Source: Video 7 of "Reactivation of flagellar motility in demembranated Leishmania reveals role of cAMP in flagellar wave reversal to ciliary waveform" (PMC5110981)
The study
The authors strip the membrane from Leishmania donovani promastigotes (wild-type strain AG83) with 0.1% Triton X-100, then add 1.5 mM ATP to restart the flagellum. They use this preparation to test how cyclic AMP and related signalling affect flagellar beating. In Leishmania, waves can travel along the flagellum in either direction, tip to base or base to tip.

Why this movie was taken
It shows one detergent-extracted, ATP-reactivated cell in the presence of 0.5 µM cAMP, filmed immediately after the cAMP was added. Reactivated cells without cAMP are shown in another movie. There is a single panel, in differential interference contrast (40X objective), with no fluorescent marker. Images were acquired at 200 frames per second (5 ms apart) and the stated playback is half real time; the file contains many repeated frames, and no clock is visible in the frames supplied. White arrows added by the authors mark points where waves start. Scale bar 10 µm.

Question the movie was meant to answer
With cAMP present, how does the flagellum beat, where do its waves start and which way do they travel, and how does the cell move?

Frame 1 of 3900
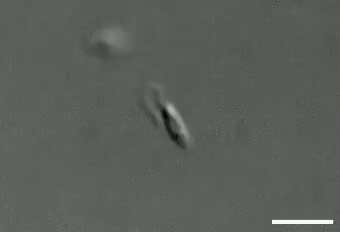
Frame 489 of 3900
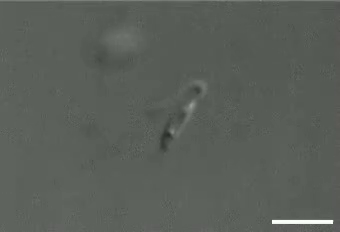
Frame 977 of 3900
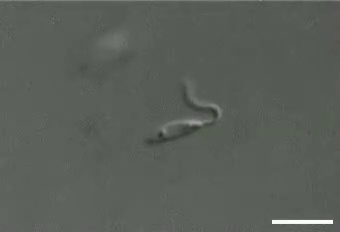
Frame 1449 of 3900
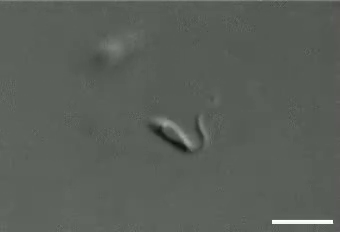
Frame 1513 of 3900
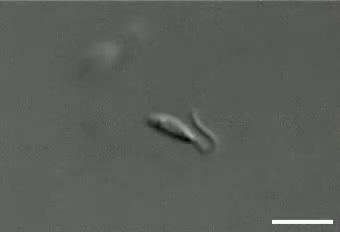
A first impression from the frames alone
The body backs around a small closed loop, so the small net displacement hides steady rearward motion. Seen: with the within-beat shuttle averaged by eye, the body centre does not just jitter in place. It moves posterior-first while the anterior end points up (about frames 1-450), right (about 1000-1500), down (about 1700-2300) and left (about 2550-3230). It closes a rough loop about 2 µm across and ends near its start. Inference: a cell that has turned just over 360° must return close to its origin, so a net displacement of about 1.5 µm is poor evidence of weak propulsion. My notes understated this. The loop gives roughly 6-7 µm of path in about 2 s, if the timebase in my notes is right. The loop centre lies on the folding flank, so the motion is equally well described as rotation about a pivot beside the body. Base-to-tip waves pushing rearward are established; an orbit this tight, combining backing and turning in a demembranated cell, is not described in the background.

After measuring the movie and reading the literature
Turning parasite backs around a small loop
One detergent-stripped Leishmania cell spinning under cAMP shifts slightly backwards in most beats (11 of 13), and a simple drag model of one beat suggests this comes mainly from pivoting about a point beside its body rather than from backward propulsion, although that cause is not proven.

Leishmania normally swims flagellum first, with waves running tip to base. When waves run base to tip and bend unevenly, the cell turns. The first reader proposed that in this stripped, cAMP-treated cell the turning hides steady rearward travel round a tight loop. The test that would settle the cause, the centre of resistance traced in every exposure, could not be completed, so what follows on cause is inference from one hand-traced beat.

The loop is seen. Exposures repeat ten times, so the movie lasts 1.95 s; the cell turns about 416 degrees. The beat-averaged body centre follows an open loop 2.5-2.8 um across, with a path of 7.5-7.9 um and an end-to-end distance of 1.3 um. In the body's frame it moves rearward 0.30 +/- 0.07 um per beat, in 11 of 13 beats. It also moves 0.41 um sideways, toward the flank where the flagellum folds, and the rearward part fades to 0.06 um in the last third, so it is not steady. Stage drift is excluded by a fixed spot. Correcting the body mark raises the rearward figure to about 0.6 um and cuts the sideways one to 0.1-0.2: the sign is firm, the size is not.

The pivot lies ahead and on the folding flank, the flagellum's side, although a fixed pivot leaves much of the motion unexplained. A drag model of one beat, not fitted to the motion, predicts 27 degrees, 0.46 um rearward and 0.35 um sideways. In it, the centre of resistance of body plus flagellum moves 0.86 um sideways and not rearward; a rough estimate from the tracked cell agrees. Without any net thrust, the modelled body still backs by 0.30 um. Rearward body motion alone is therefore weak evidence of rearward propulsion. Against this reading, the corrected body mark backs about 0.15 um more per beat than modelled, which leaves room for some rearward thrust. I put offset pivoting at 70% and thrust at 20%.

One live cell turning with base-to-tip waves also backs, about 2.1 um, and the tip-to-base control goes 10.9 um forward; each rests on two hand-marked frames. These do not show what cAMP or stripping contributes.

The paper says the cells turn around a point without translation, about 30 degrees per beat (Fig. 4), and plots no path. A later preprint reports backwards swimming when this beat is more symmetric, and drag theory of circling flagella is established. What remains new is small: the path and offset pivot of one cell.

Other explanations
1. Real rearward thrust curled into a circle by turning: about 20% as main cause. For: rearward in 11-13 of 13 beats, expected sense for base-to-tip waves, shortfall of the model with the corrected body mark, larger backing in live Video 8. Against: rearward part about zero at the centre of resistance in the model and the uncorrected estimate; body backing also appears in the thrust-free model.
2. DIC or fitting offset that turns with the cell: about 7% as sole cause, but it contributes. A 0.8 um shift of the mark changes rearward motion from 0.30 to 0.61 um; this makes it larger, not zero.
3. Surface tether: about 3%. Free-swimming model gives the turn per beat, but that does not exclude a weak contact.
4. Stage drift or flow: under 2% (fixed spot; drift term). Flow itself was not measured.

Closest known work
Nearest, opened in passages: PMC12637542 (preprint): Leishmania base-to-tip beats rotate the cell; in two outer-dynein heavy-chain mutants the beat is more symmetric, 'causing slow backwards swimming rather than rotation'; a phosphodiesterase inhibitor raised cAMP and induced the beat. Same: base-to-tip waves turn or back the cell. Left as new: the body path and pivot during turning, in one stripped cell.
PMC5110981 (source, opened): same cell, turning about a point; no path.
PMC7595685 (passages): asymmetric beat rotates Leishmania with fixed polarity; no pivot in the passages read.
PMC8323821 (passages): resistive-force theory matches circling of isolated Chlamydomonas flagellar apparatus; same principle, other organism.
PMC6333917: not opened, abstract opening only.

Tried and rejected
Mask plus opening merged flagellum and body. Two narrower ellipse fits sat off the body. Automatic flagellum skeletons were swamped by compression noise (lengths 24-56 um against 14.8 in the paper), so one beat was traced by hand. The random-heading surrogate only rotates a constant vector and is not used as a significance test. Automatic tracking of Videos 6 and 8 failed (a check error, a check poor).

